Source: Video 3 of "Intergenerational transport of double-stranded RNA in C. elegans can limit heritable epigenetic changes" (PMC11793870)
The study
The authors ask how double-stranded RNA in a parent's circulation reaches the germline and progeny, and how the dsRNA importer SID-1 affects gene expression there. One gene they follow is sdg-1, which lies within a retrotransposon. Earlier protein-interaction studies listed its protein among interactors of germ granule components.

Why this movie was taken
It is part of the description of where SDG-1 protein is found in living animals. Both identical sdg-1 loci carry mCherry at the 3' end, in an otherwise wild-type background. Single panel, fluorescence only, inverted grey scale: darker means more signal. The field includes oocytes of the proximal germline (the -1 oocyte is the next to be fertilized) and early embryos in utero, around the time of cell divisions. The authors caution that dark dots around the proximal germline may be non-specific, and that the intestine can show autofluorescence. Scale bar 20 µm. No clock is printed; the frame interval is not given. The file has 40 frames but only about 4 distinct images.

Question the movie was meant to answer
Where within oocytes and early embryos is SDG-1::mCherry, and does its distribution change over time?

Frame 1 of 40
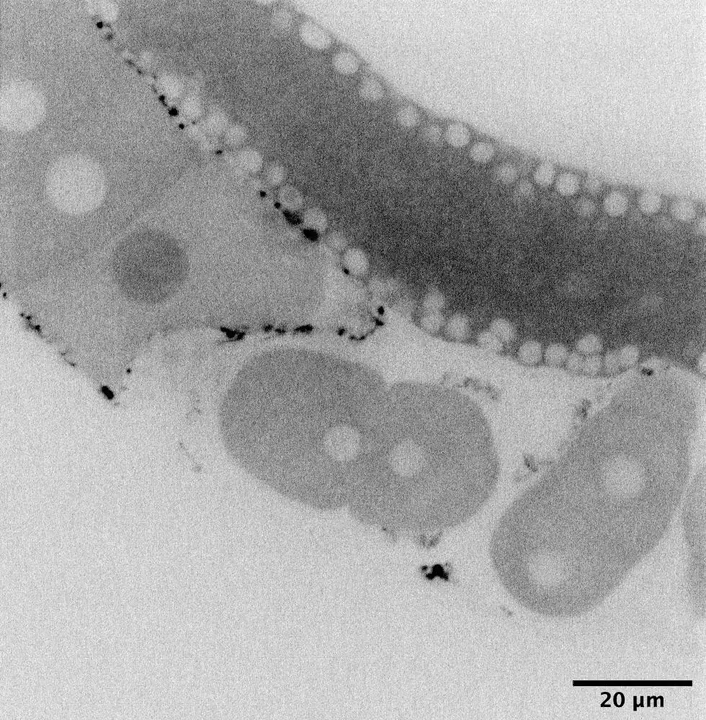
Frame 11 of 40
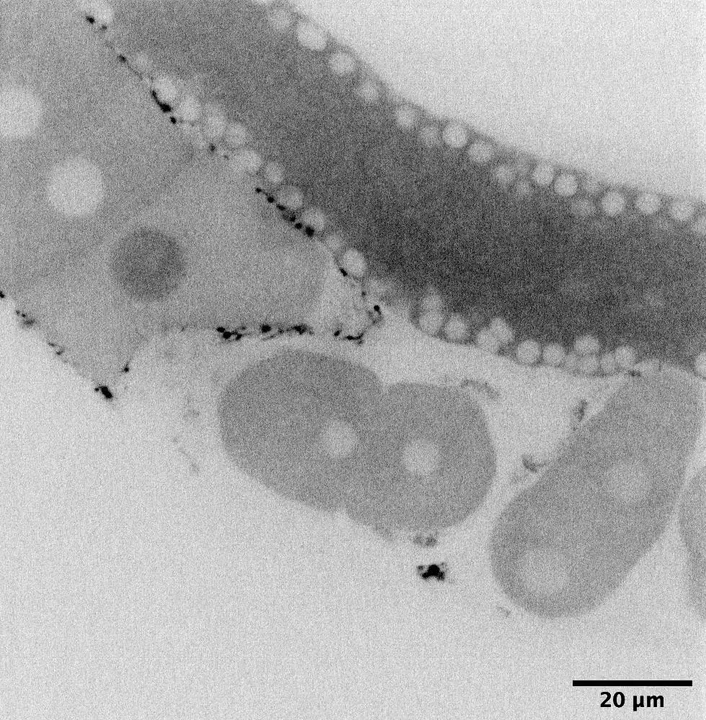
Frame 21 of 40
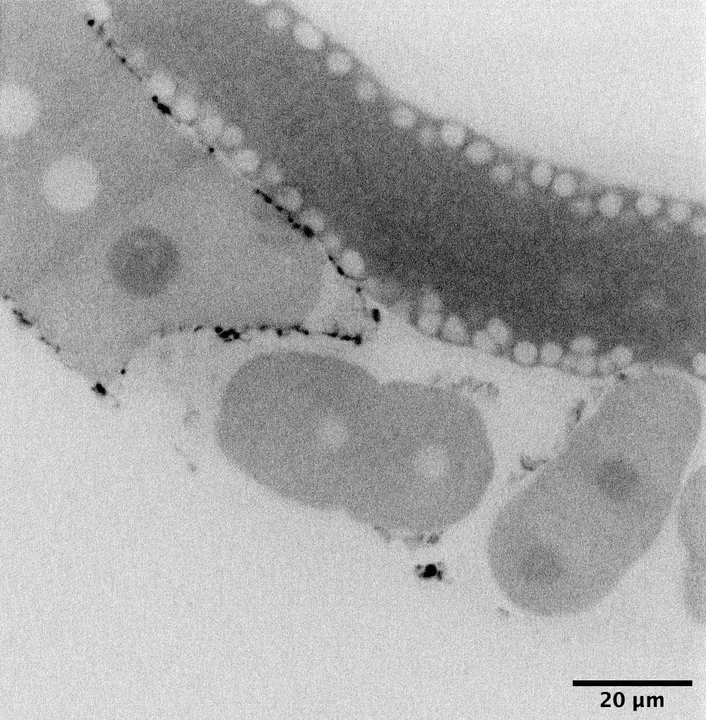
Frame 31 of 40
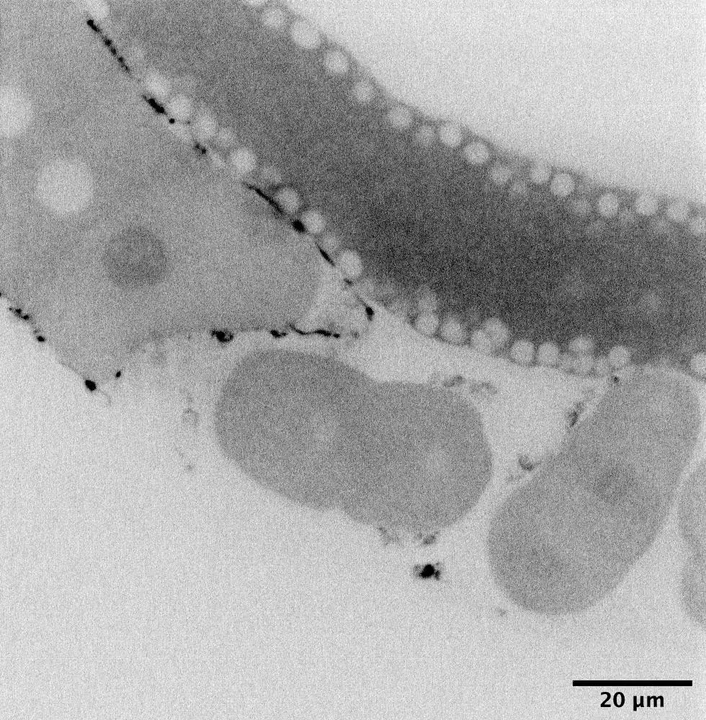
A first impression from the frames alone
Nuclear SDG-1 contrast flips between adjacent oocytes. Seen: in all four distinct images the -1 nucleus holds more SDG-1::mCherry than its cytoplasm, while the next oocyte nuclei hold clearly less. All have rounded, sharp outlines, and no intermediate oocyte is in view. Established: the -1 oocyte is closest to sperm-derived maturation signals, and its nucleus shifts away from the spermatheca before envelope breakdown. The -1 nucleus here already lies toward the younger oocyte and does not move relative to it. Inference: import, retention or partial pore permeability switches on over one oocyte position. Adjacent cells with the same protein act as internal controls, so focus or bleaching cannot produce opposite signs.

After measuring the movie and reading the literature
Protein fills egg nucleus just before fertilization
In worms, the SDG-1 protein is kept out of the nuclei of younger egg cells but concentrates in the nucleus of the egg cell next in line for fertilization; the paper already reports this, and its other movies suggest, from one animal, that the egg's stage of maturation rather than its place in the queue sets the timing.

What could not be tested comes first: no movie carries an envelope marker, an inert matched protein or a clock. The pattern below is seen; its cause is inferred.

As a worm oocyte reaches the front of the line, it prepares to dismantle its nucleus and be fertilized. In this movie the foremost (-1) nucleus holds more SDG-1 than its cytoplasm in 4 of 4 images (+27 to +37 grey levels), and both younger nuclei hold less. Clean cytoplasmic patches of the same oocyte span only 107-111.5, against 148 in the nucleus. A second animal, in Video 1, shows the same in 15 of 15 images. Opposite signs within one image cannot come from bleaching. The observation stands, for two animals.

The reader proposed a switch over one oocyte position. Video 2 speaks against that: its -1 nucleus is pale in 13 of 13 images. Videos 2, 3 and 4 register as one animal (0.82 and 0.90, against 0.29 for a different field). In order they show a -1 nucleus pale, then dark, then dissolving around ovulation. At the end of Video 2 its deficit weakens from -38 to -28 without a blurred edge, while its neighbour does not follow. So position is not sufficient, and maturation time fits better. This rests on one animal and, by inference, one oocyte.

The likeliest cause is failure of the nuclear barrier as envelope breakdown begins. Embryo nuclei in the movie also reverse sign. Gong and colleagues saw tubulin and an unrelated GFP tetramer, both excluded beforehand, concentrate in the -1 nucleus at breakdown. This nearly meets the reader's refutation test, though that GFP was not matched to SDG-1.

Some results go against this reading. The dark nuclei are still round, and enrichment lasts all of Video 1. Ratios exceed Gong's 1.2-fold even with no offset subtracted (1.25-1.75), although display scaling is unknown. A ribosomal protein only equilibrated. Shrinkage of the dark nuclei (6.07 to 5.41 and 5.51 to 5.03 um) is accompanied by a smaller fall in -2, so focus may contribute. SDG-1-specific import or retention therefore remains open. The reporter lacking SDG-1 does not settle it, because small free proteins enter oocyte nuclei anyway.

The source paper states the main finding and its link to breakdown in its text, video legends and Figure 7D. Only the measurements and the pale Video 2 oocyte are added. The finding is real, already published, and probably reflects a general event.

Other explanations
1. Regulated import or nuclear retention of SDG-1 in an intact nucleus, about 20%. For: round outline and sustained enrichment, 15 of 15 images in Video 1; ratios above 1.2. Against: entry also coincides with envelope events in embryos; integrated excess falls in both dark nuclei (153 to 102 thousand; 239 to 223 thousand), although leaving focus could do that. The reporter without SDG-1 coding sequence is in cytoplasm and nuclei, but small free proteins reach twofold in oocyte nuclei anyway, so it does not decide. 2. A switch fixed by oocyte position alone, about 3%. Against: Video 2, 0 of 13 images. One animal, so this shows position is not sufficient, not how often. 3. Focus, bleaching or display artefact, about 1%. For: single plane, unknown scaling, fading cytoplasm; -1 edges in Video 1 are broader (1.01-1.35 um) than -2 (0.68-0.84 um). Against: opposite signs in one image, no clipping in the -1 nucleus, two animals. 4. Nuclear autofluorescence, about 1%. Against: -2 and -3 are pale and embryo nuclei switch within one image interval. No untagged movie was available.

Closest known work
Nearest opened paper for the observation: PMC11793870 (source), the same result in the same movies. Nearest independent opened paper: PMC11222656 (Gong 2024): in C. elegans -1 oocytes, tubulin and tetrameric GFP excluded from the nucleus concentrate in it at germinal vesicle breakdown. Same cell, stage and sign; differs in protein, has a leakage marker, and shows dependence on size and charge. Left as new: only numbers for SDG-1, shrinkage of the dark nucleus (2 of 2), and the pale -1 with possible onset in Video 2 (one oocyte). PMC10355831 (abstract only): stepwise PLK-1-driven pore disassembly in zygotes. PMC8270938 (opened, selected passages): CSR-1 isoforms; it is not the Charlesworth 2021 paper the authors cite for CSR-1b, which I did not find or read.

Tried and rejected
Hidden repeats among distinct images: none. Every -1 oocyte nuclear: rejected by Video 2, 0 of 13. Position-only switch: rejected as sufficient. First cytoplasmic-disc null included a dark patch near the gut (maximum 159.7); redone in clean cytoplasm. Onset in Video 2: ratio 0.506 to 0.599 over the last four images; the edge test found no blurring, so I now report it as possible onset, in one moving nucleus. Shrinkage: the -2 radius also falls slightly (4.96 to 4.69 um in Video 3, 4.78 to 4.62 um in Video 1), so part of the trend may be focus or bleaching; the per-angle radius spread in frames 21 and 31 (0.73, 0.44 um) is inflated, perhaps by nearby structures. Absolute nuclear ratios: rejected as unsafe (offset sweep). Search for SDG-1 localization in other papers found none.

